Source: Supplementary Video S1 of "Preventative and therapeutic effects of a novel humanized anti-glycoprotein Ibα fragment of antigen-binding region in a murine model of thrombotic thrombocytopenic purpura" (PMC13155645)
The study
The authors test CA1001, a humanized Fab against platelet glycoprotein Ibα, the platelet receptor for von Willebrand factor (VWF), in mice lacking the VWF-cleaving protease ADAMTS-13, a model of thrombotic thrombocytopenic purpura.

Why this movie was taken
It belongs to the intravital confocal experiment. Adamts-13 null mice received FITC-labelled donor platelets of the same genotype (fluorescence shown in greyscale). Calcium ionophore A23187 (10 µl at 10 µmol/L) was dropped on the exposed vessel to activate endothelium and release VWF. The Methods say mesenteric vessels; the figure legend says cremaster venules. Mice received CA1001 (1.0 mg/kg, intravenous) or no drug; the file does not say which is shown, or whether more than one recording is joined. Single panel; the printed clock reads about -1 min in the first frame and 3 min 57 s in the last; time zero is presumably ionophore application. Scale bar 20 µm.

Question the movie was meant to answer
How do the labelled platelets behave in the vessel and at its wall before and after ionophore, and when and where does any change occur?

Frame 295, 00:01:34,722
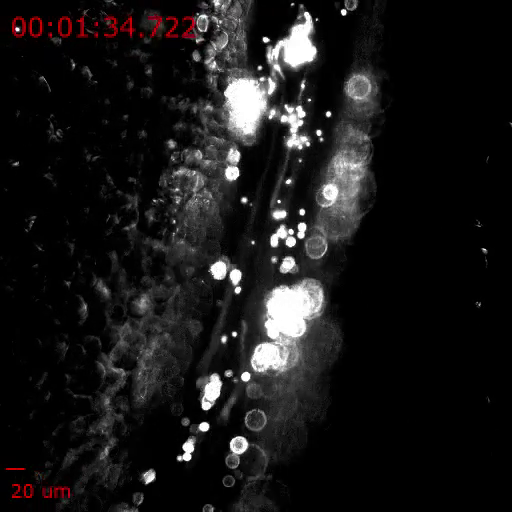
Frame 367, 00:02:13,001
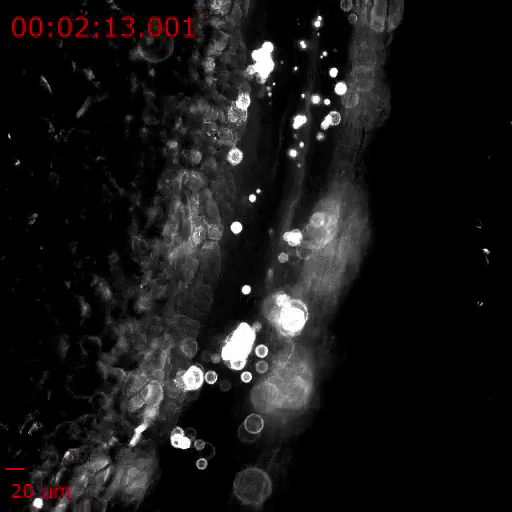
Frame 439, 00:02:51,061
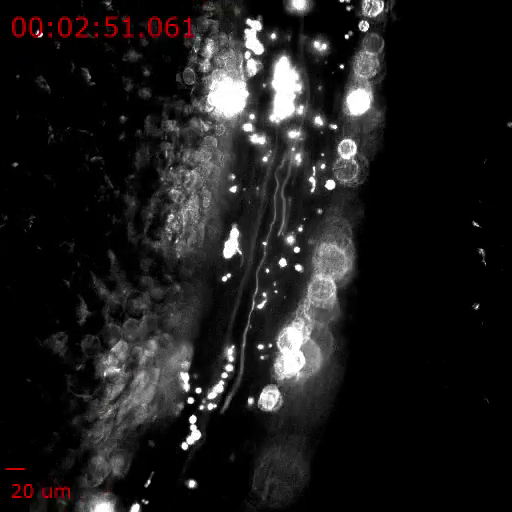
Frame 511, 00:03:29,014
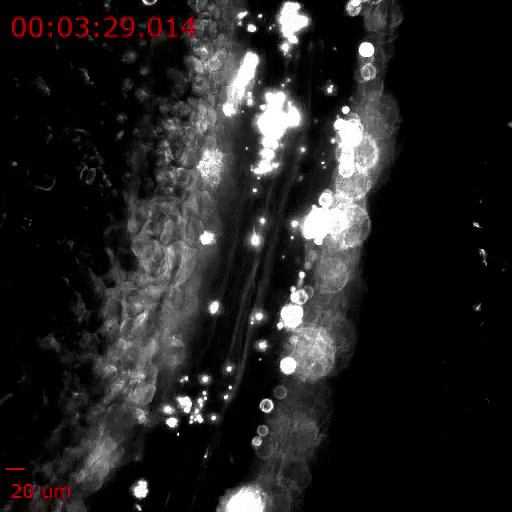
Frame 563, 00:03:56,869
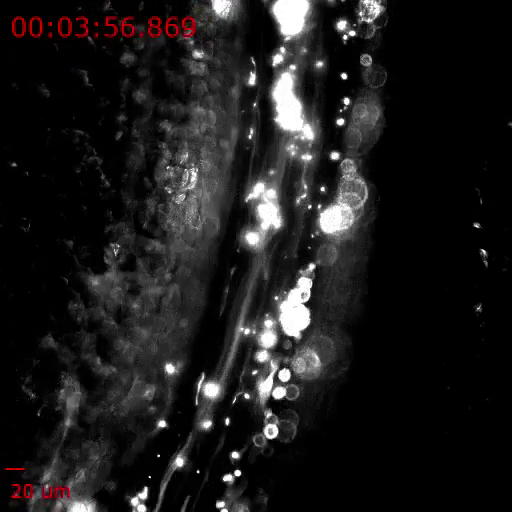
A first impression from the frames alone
Smooth, flexible strands up to 200-300 µm become most conspicuous minutes after platelet capture starts, while the aggregate load is low. Frames: capture begins at time zero, but wavy, kinked or hooked strands are plainest from about 158 s (e.g. two wavy parallel lines at 171 s, a hooked one at 219 s, several at 228-237 s), after mean saturated area has fallen to 4-5% of the vessel. Much of their length is smooth, not beaded. Knowledge: VWF strings carry platelets as beads, and VWF is unlabelled here. Inference: something FITC-positive must coat or form the smooth parts, such as drawn-out platelet membrane, microparticles or a very thin platelet layer, so the visible strand may be a late remodelled product of capture rather than its starting scaffold. A slow focus drift toward the wall could also produce the delay.

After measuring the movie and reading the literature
Late "strands" are probably tracks of moving platelets
Smooth wavy lines do become more common minutes after platelet capture starts, but only 8 of 111 long lines were matched in place in the next image 0.8 s later, no more than chance, so they are not lasting strands and are most likely blurred tracks of moving platelets.

What remains untested comes first. Exposure time is not given in the text searched, flow speed was not measured, and a search for time-locked wiggles was inconclusive. Motion blur is therefore inferred; what is measured is that the lines do not last.

The first reader saw smooth, flexible strands that become conspicuous minutes after platelet capture begins and proposed a late product of capture. The lines are real image features up to about 230 µm long, and they do increase, from 1.4 ridge pixels per 1000 free pixels at 45-60 s to 8.8 at 225-240 s. They are not late in origin: density at 16-24 s was already 6.7. Lines pasted into each epoch show that aggregates and haze hide only about half of them at 32-60 s, so the dip and later rise are real.

Are the lines objects? An anchored strand should be found again 0.8 s later. Of 111 long lines after 100 s, 8 overlapped more than half with lines in the next unique frame, against 6 of 103 for frames 25 apart. Lines pasted into the next frame were recovered in 34 of 37 trials, and bright stuck bodies overlapped 0.74. By eye, the wavy pair at 171 s is gone in the neighbouring images while beads beside it stay. At one site a short curved line bends beside a stationary ring, as a moving particle would.

The second movie matches the CA1001 row of Fig. 3A. With almost no wall aggregates, it still shows such lines: 5 of 156 recur in the next frame, against 4 of 156 by chance, and pasted lines are found in 51 of 52 trials.

Moving labelled platelets drawing their paths during an exposure explain this best, at about 85%. They need no coating on unlabelled VWF. Three measurements pull the other way. No lines were detected before ionophore, although the detector would have found them (60 of 60 in the main movie). The late rise is not masking. At equal threshold the second movie has about ten times fewer lines and no late rise. Streaks can accommodate these if flow or focal plane changed, which the images and the paper's flow-restoration plot suggest but do not prove. Shifted matching gave a small, non-significant excess (46/111 versus 34/103, p=0.21). Rapidly shed strings therefore remain possible for a minority.

These counts cover one movie of each kind. In them, lines should not be counted as VWF strings unless seen in consecutive frames.

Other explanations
1. Real platelet-VWF or membrane strings that move, flex or are shed within 0.8 s; about 11%. For: absent before ionophore, denser in the movie matching the untreated row, rising late; wavy shapes; a shifted-match test gave 46/111 over 0.6 at lag 1 versus 34/103 at lag 25 (not significant, p=0.21; this shift search had no positive control). Against: a string moving during the exposure should blur, yet lines are sharp; not one class of line is shown to last.

2. Lasting, anchored, remodelled strands as the first reader proposed; about 2%. Against: 8/111 in-place recurrence equals chance while pasted strands are found 34/37; already dense at 16-24 s.

3. Static wall fibres revealed by focus drift; under 1%. Against: fibres would persist. Focus change may still alter how many moving platelets are seen.

4. Detector, display or compression artefact; about 1%. Lines are plain by eye; saturation and haze change detection about twofold.

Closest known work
Nearest opened: PMC8652131 (passages only): VWF strings on cultured endothelium with TTP plasma, fixed and stained for VWF and platelets. Same idea of endothelial strings that hold platelets when ADAMTS-13 is lacking; differs in being fixed, VWF-stained and in vitro. Nothing is left as new here, since the lines in this movie are not shown to be strings.

PMC13155645 (source, opened): same movies; platelet accumulation and flow restoration only.

PMC6863762 (abstract only): VWF strands forming nets in arteries.

PMC9099138 (opened by keyword only, no match for streak or exposure): microflow velocimetry review; gave no precedent. That moving fluorescent cells streak during an exposure is established knowledge, not a citation found here.

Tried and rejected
My own earlier claim that the delay is mostly masking by aggregates and haze: tested by pasting late lines into each epoch and rejected (25/35 and 26/39 recovered at 32-60 s versus 44/53 late). Shared-wiggle test in S2 frame 260: no peak at zero offset, one trace ran off the line. Shifted matching for drifting strings: 46/111 versus 34/103, p=0.21. First jitter script failed, rerun. Flow speed from line length not attempted: exposure unknown. Literature searches gave no direct streak or in vivo string-movie match.

